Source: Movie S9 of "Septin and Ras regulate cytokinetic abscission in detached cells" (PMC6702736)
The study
The authors ask how the late steps of cell division depend on attachment to a surface. They compare human BJ fibroblasts (hTERT-immortalized, non-transformed), BJ cells expressing SV40 large T antigen (BJ-LT), and BJ-LT cells also carrying an oncogenic HRas mutant (BJ-LT-Ras). Mitotic cells are collected by shake-off, then cultured on fibronectin or in suspension.

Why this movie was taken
It is the control for a companion movie in which BJ-LT-Ras cells were kept in suspension for 3 h before plating. Here, mitotic BJ-LT-Ras cells were seeded on fibronectin directly after isolation, with no suspension period and no drug mentioned. It is a single panel of transmitted-light time-lapse, without fluorescent markers. The printed clock (h:mm:ss) runs from 0:00:00 to 1:06:25 over 34 frames, on average about 2 min apart. Whether zero is the moment of seeding is not stated. Scale bar 50 µm.

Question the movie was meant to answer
How does a mitotic BJ-LT-Ras cell placed directly on fibronectin behave over time, and whether, when and how do its daughters separate?

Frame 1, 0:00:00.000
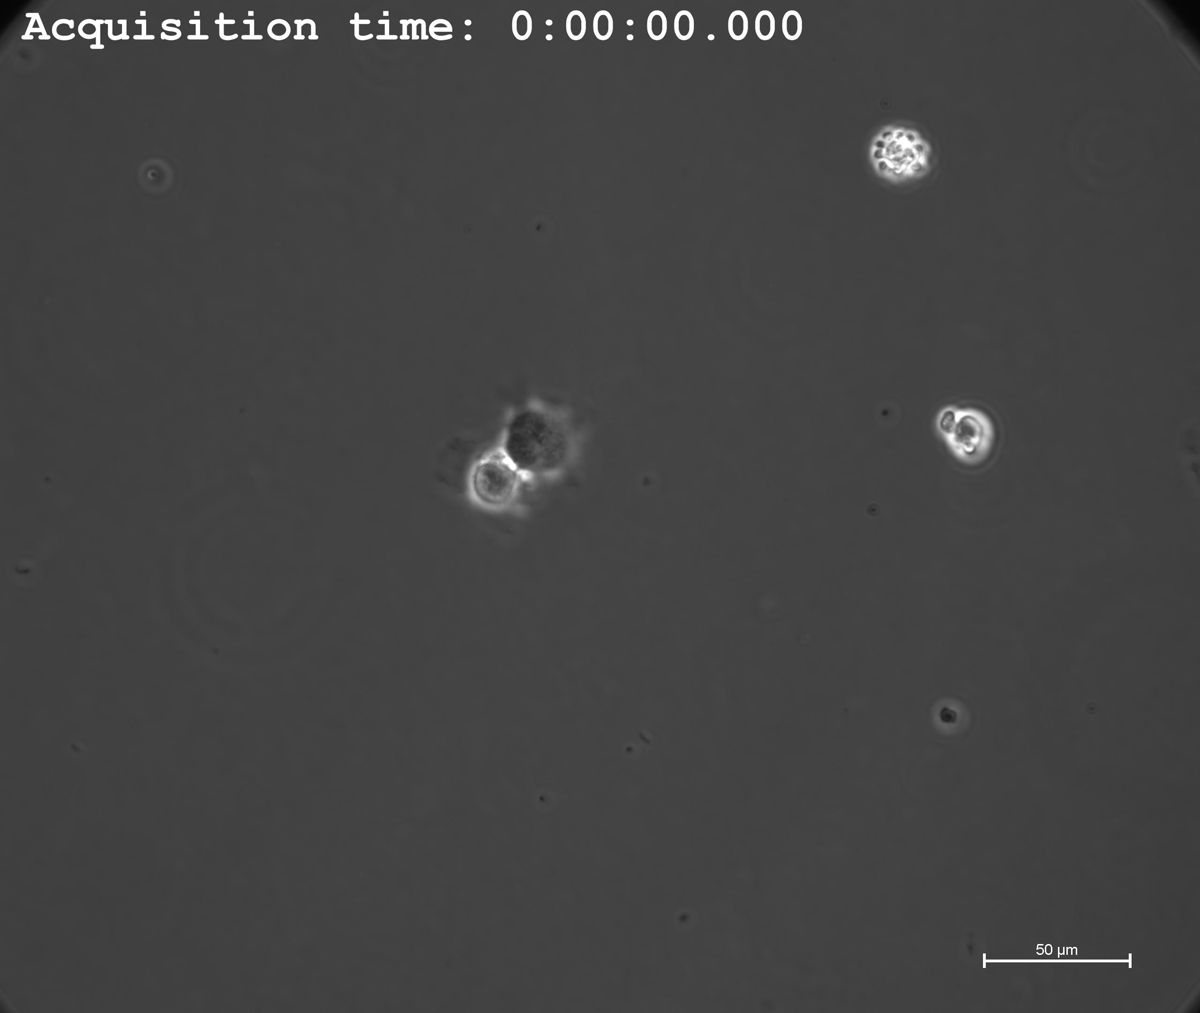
These are transformed human fibroblasts caught in mitosis and placed on fibronectin, and the question is how they finish dividing when they can grip a surface. Normally, a contractile actomyosin ring pinches the cell after anaphase until only a thin intercellular bridge, packed with microtubules around the midbody, joins the daughters. ESCRT-III then cuts the bridge (abscission). In non-transformed fibroblasts, integrin signalling through FAK, PLK1 and CEP55 is needed to bring ESCRT components to the midbody. Integrins also let the daughters respread and pull, and such traction has been reported both to promote and to delay abscission [PMC5823655]. Large T disables p53 and Rb, and oncogenic Ras drives growth signalling; here the cells also get no spell in suspension.

The central pair is probably two daughters whose furrow has already closed most of the way, since two rounded bodies, roughly 22 and 16 µm across, meet at a narrow, bright junction. Two cells that merely touch would look similar, and no bridge can be resolved. Attachment seems to have begun: a thin, irregular skirt surrounds the larger body and a smaller one fringes its partner, suggesting early protrusions, although the difference in size may partly reflect focus or spreading. The other cells remain round and refractile, so they are weakly attached at most; one is covered in blebs or vacuoles and may be unhealthy, and another carries a small bud.

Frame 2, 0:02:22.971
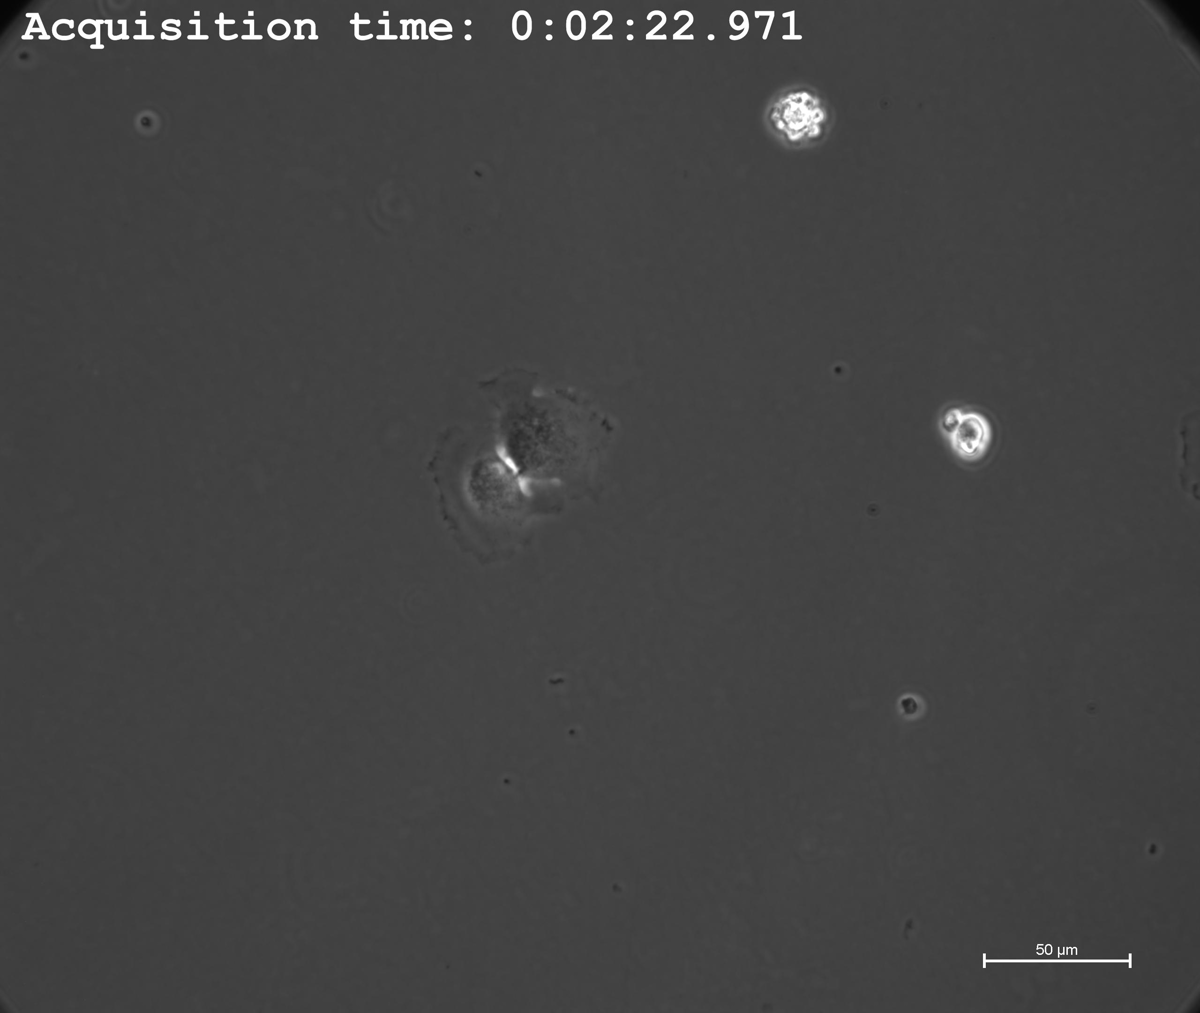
Both daughters are spreading on fibronectin while still joined, so adhesion and the end of division are proceeding together. Broad, thin lamellae now surround the two bodies, with ruffled, dark margins lying roughly 13-15 µm beyond the smaller one. The bright halo around this daughter has faded, which fits flattening. Some of the apparent gain may come from sharper focus at the substrate, since faint protrusions were already present.

Integrin engagement probably activates Rac and Arp2/3, driving actin polymerization at the edge. The lamellae extend mainly away from the partner, as expected when the poles of dividing cells respread while actomyosin still constrains the furrow region. The narrow, refractile junction persists, which strengthens the case for sister cells, but there is no visible separation or elongated bridge yet.

The blebbed cell has shifted about 35 µm, so it is not firmly attached; the budded cell stays in place but remains round.

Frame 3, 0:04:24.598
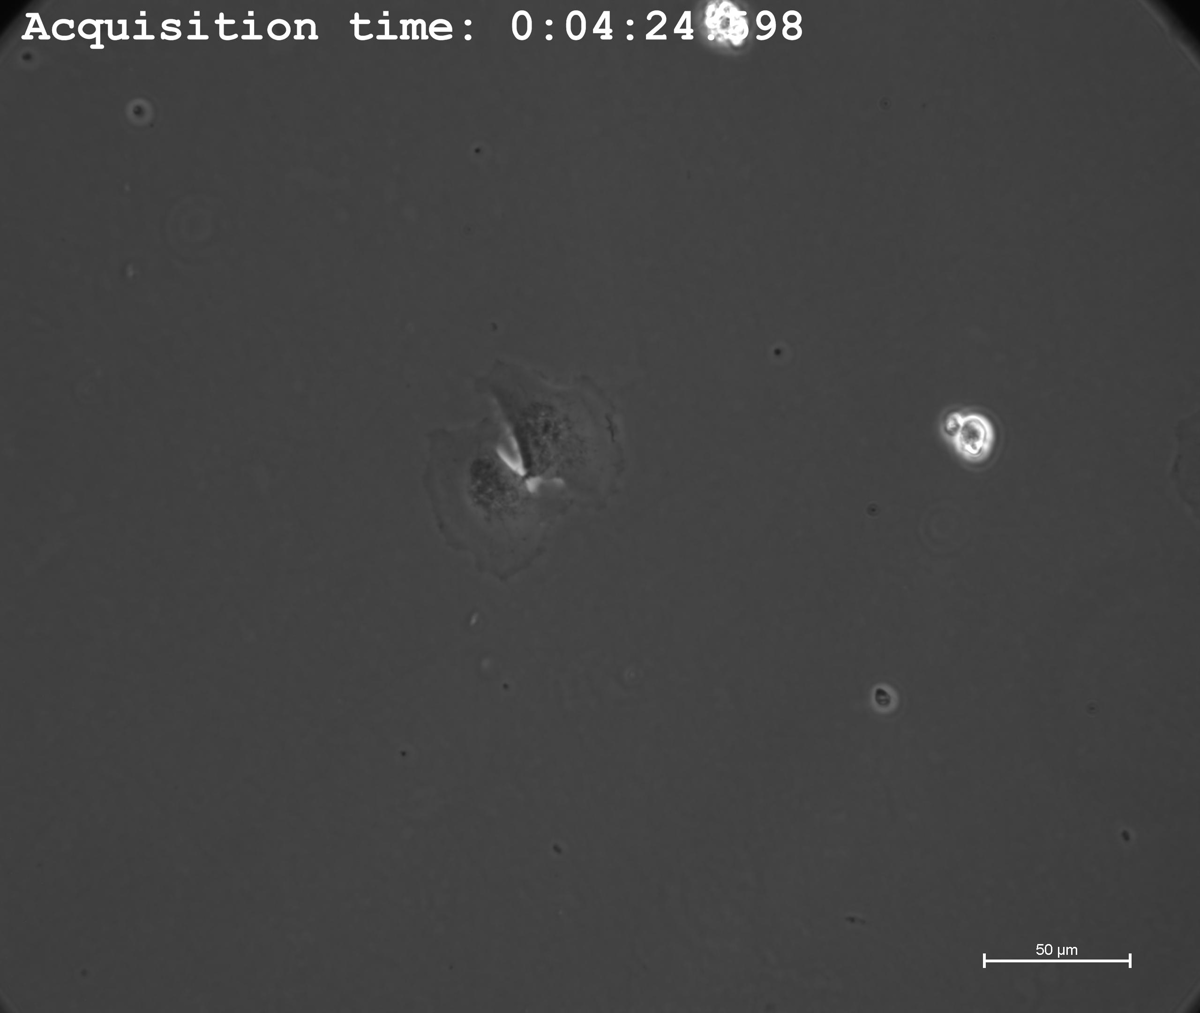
The daughters are flattening onto fibronectin while staying joined at a narrow neck. The smaller one has lost most of its remaining halo, and both bodies now look dark, granular and low, so spreading has moved from the rim to the whole cell. The outer edges gained only about 3-5 µm and became smoother and more continuous, so the lamellae are probably now being stabilized by new integrin adhesions as actin keeps polymerizing at the front.

Between the sisters, bright clefts converge from both sides on one small point, and the upper cleft has lengthened and opened. This fits a nearly closed furrow with the daughters starting to pull apart around it, although flattening alone could reshape the clefts. The point of contact is probably a short bridge, but no midbody is resolved and nothing shows it has been cut.

The blebbed cell moved another 40 µm or so, roughly in the direction of nearby floating particles, suggesting passive drift; the budded cell remains in place, round and unspread.

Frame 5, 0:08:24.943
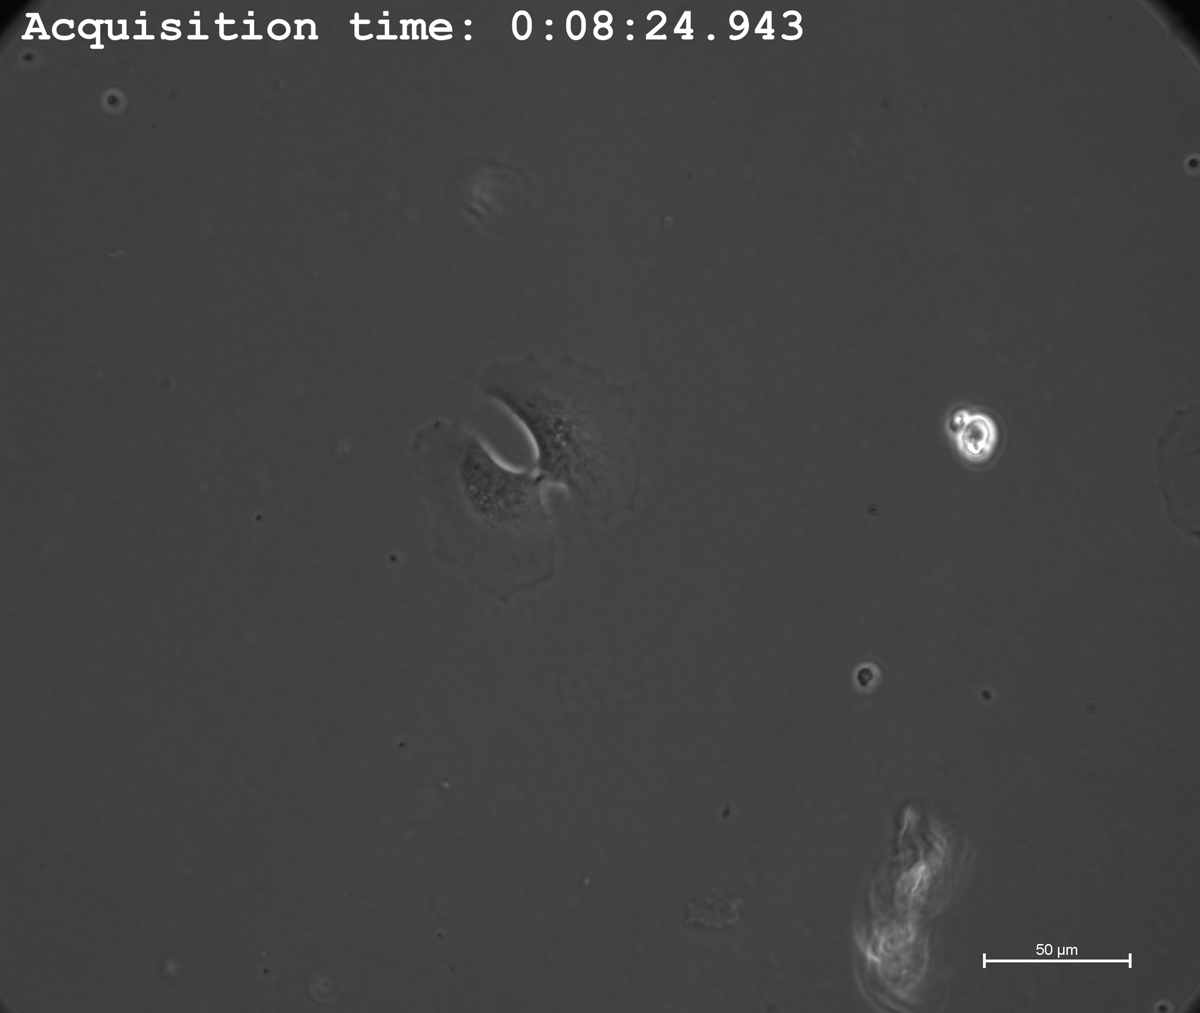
The daughters are pulling their facing edges apart while a short neck still ties them together, so cytokinesis has probably reached the intercellular bridge stage. The cleft on one side widened from a slit into a U-shaped gap about 10-15 µm across at its mouth, while the opposite cleft became a small notch. A tiny dark spot now sits in the neck and may be the midbody, the dense remnant of the spindle midzone, but this contrast cannot identify it. The neck remains continuous, so there is no sign of abscission.

The outer lamellae advanced another 3-9 µm, furthest at the smaller daughter's far end. Their grip on fibronectin probably directs actomyosin tension across the neck, and the smooth, concave edges lining the gap fit membrane held taut between adhesions. Retraction of these edges could also widen the gap without stretching the bridge.

The budded cell still has not spread, and the blebbed cell has left the field, consistent with poor attachment.

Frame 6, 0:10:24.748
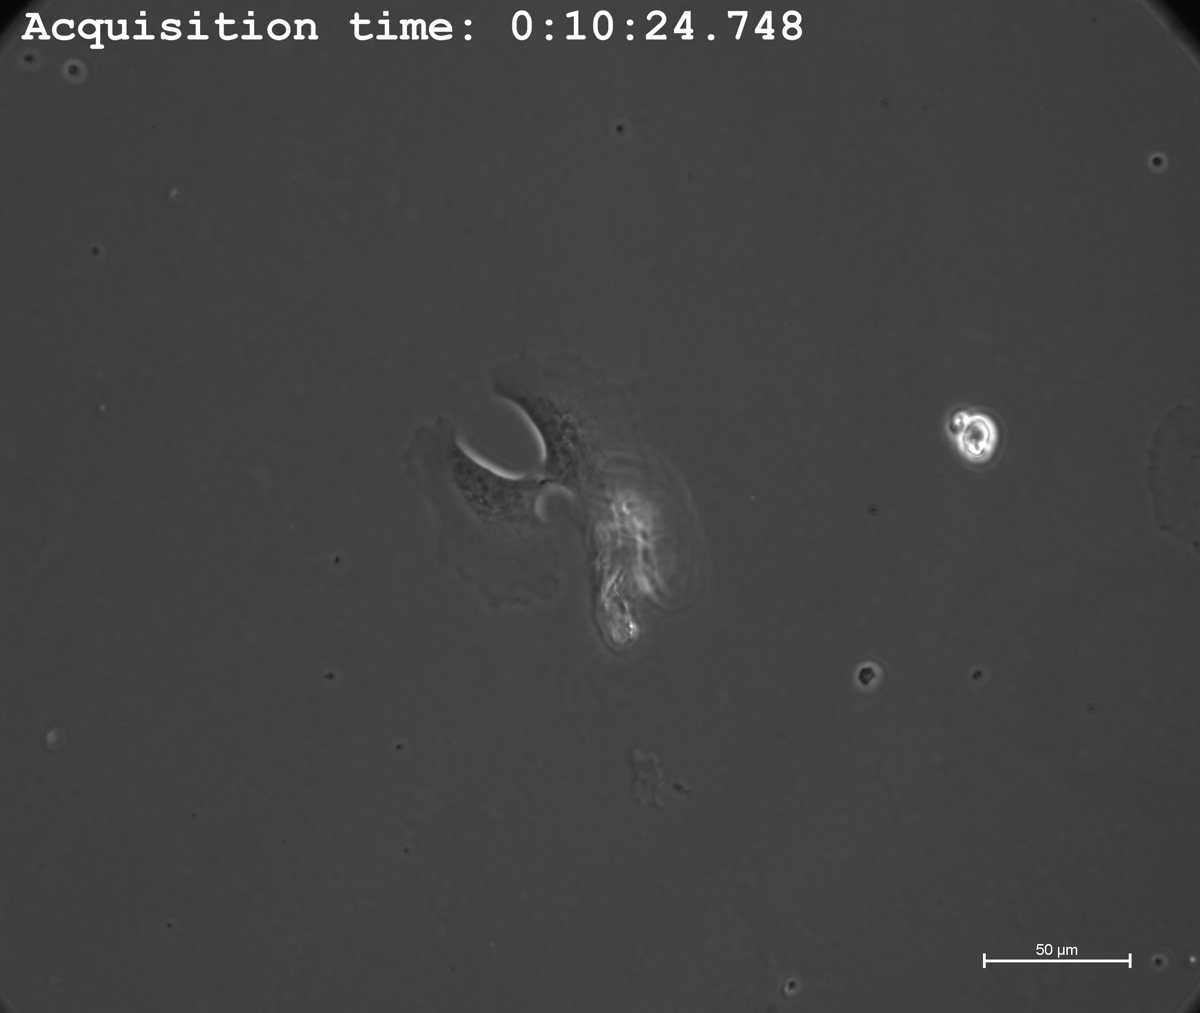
The daughters are now clearing the space between them mainly by retracting their facing edges, while the neck still holds them together. The large gap broadened by roughly 8-10 µm midway along its length, and the notch on the opposite side reopened into a rounded bay about 12 µm wide, leaving the neck as a short strand flanked on both sides. The smaller daughter's outer lamella gained only about 2-3 µm, so outward spreading alone does not account for the opening. Myosin II contraction probably draws the inner margins back against the adhesions anchoring the far sides, leaving the granular cell bodies crescent-shaped.

The dark spot in the neck now looks like a short bar. This could be a midbody-containing bridge starting to be drawn out, but a change in focus could also do this. The neck has barely lengthened and shows no break, so abscission is not evident. Floating debris hides much of the larger daughter's outer edge, so its spreading cannot be judged. The budded cell remains round.

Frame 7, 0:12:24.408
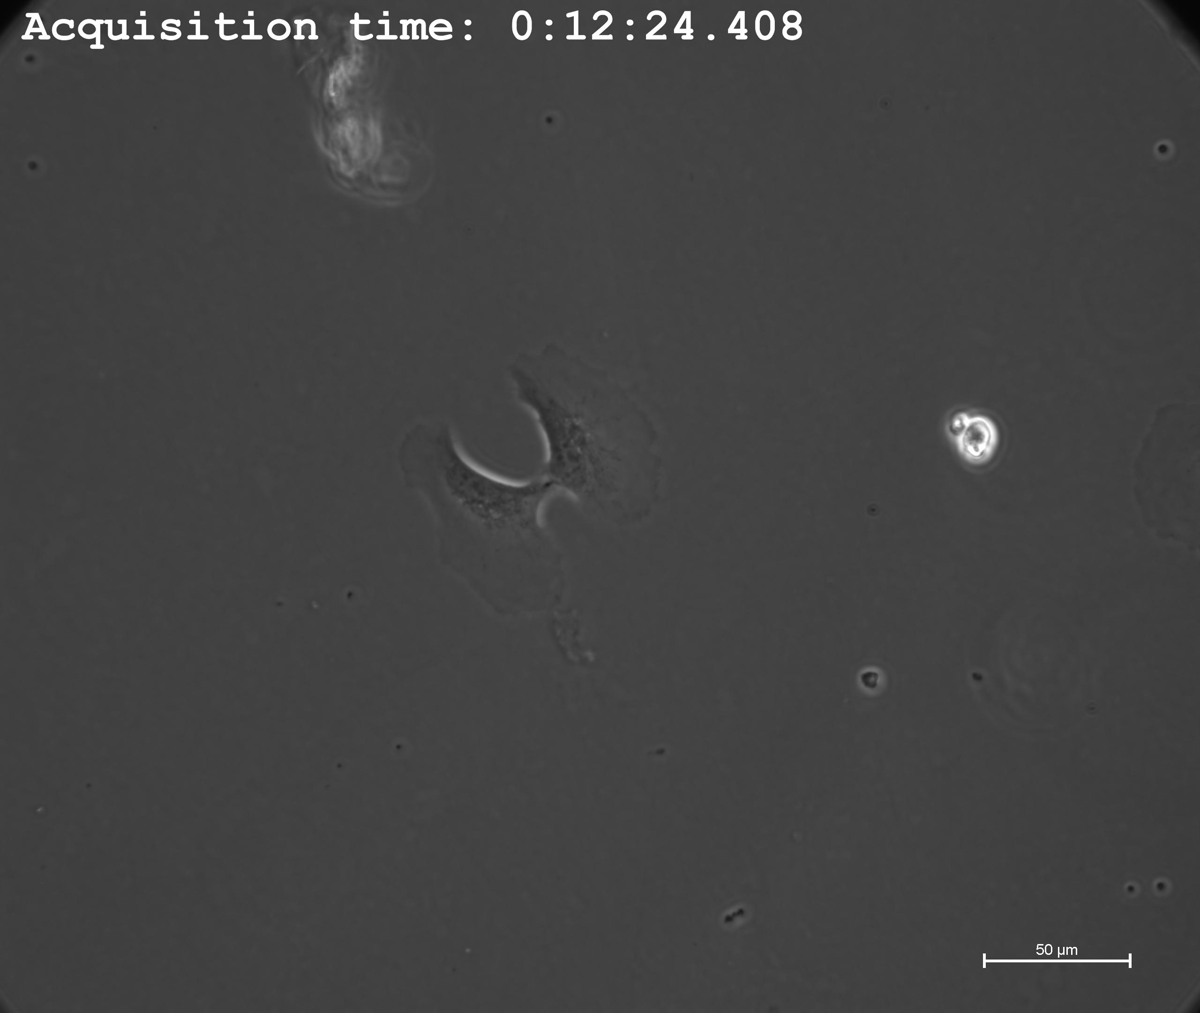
The daughters are now polarized back to back, each with a broad lamella facing away from its sister and a taut concave rear facing the gap. With the debris gone, the larger daughter shows a fan reaching roughly 25-30 µm beyond its granular body, so both sisters have spread, although how much it gained over this interval cannot be judged. The smaller daughter's outer edge advanced about 2-4 µm.

The gap's mouth widened by roughly 8 µm, mostly because the larger daughter's overhanging tip straightened into a narrower arm, while the opposite bay deepened slightly. Rac-driven protrusion at the outer edges and myosin II contraction at the rear would probably produce this division of labour.

The neck is still continuous and hardly longer, and its dark bar persists, making a midbody more plausible but not proven. Traction is therefore reshaping the cells more than stretching the bridge, with no sign of abscission. The budded cell remains round.

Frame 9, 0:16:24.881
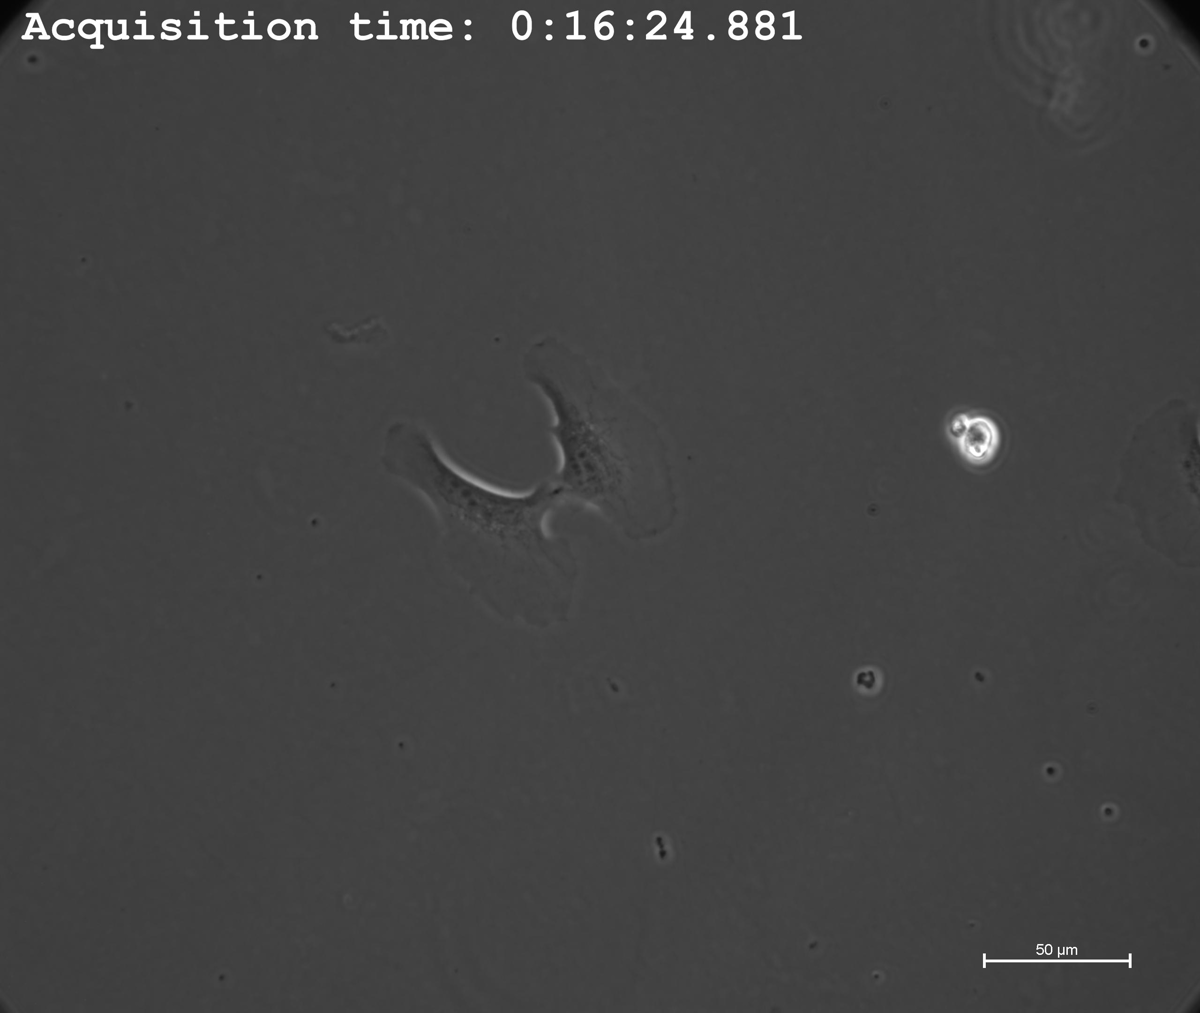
The daughters are turning from simple fans into elongated, migratory shapes, and their outward pull is now opening the space between them more than stretching their link. The large gap's mouth widened by roughly 10 µm and the opposite bay by a few more. The initially larger daughter's outer lamella advanced about 4-5 µm, somewhat more near the bay.

The initially smaller daughter drew in part of its outer flank, leaving a concave edge between a paddle-like arm and its main lamella. Local actomyosin contraction between separate adhesion sites probably causes this, as in fibroblasts choosing protrusions. A small cusp now splits the larger daughter's facing edge, perhaps marking a lingering adhesion that resists retraction.

The neck is slightly clearer but barely longer, and its dark bar persists, so there is still no evidence of abscission. A spread cell advancing into the field shows that the sisters are not alone in adhering, while the budded cell stays round.

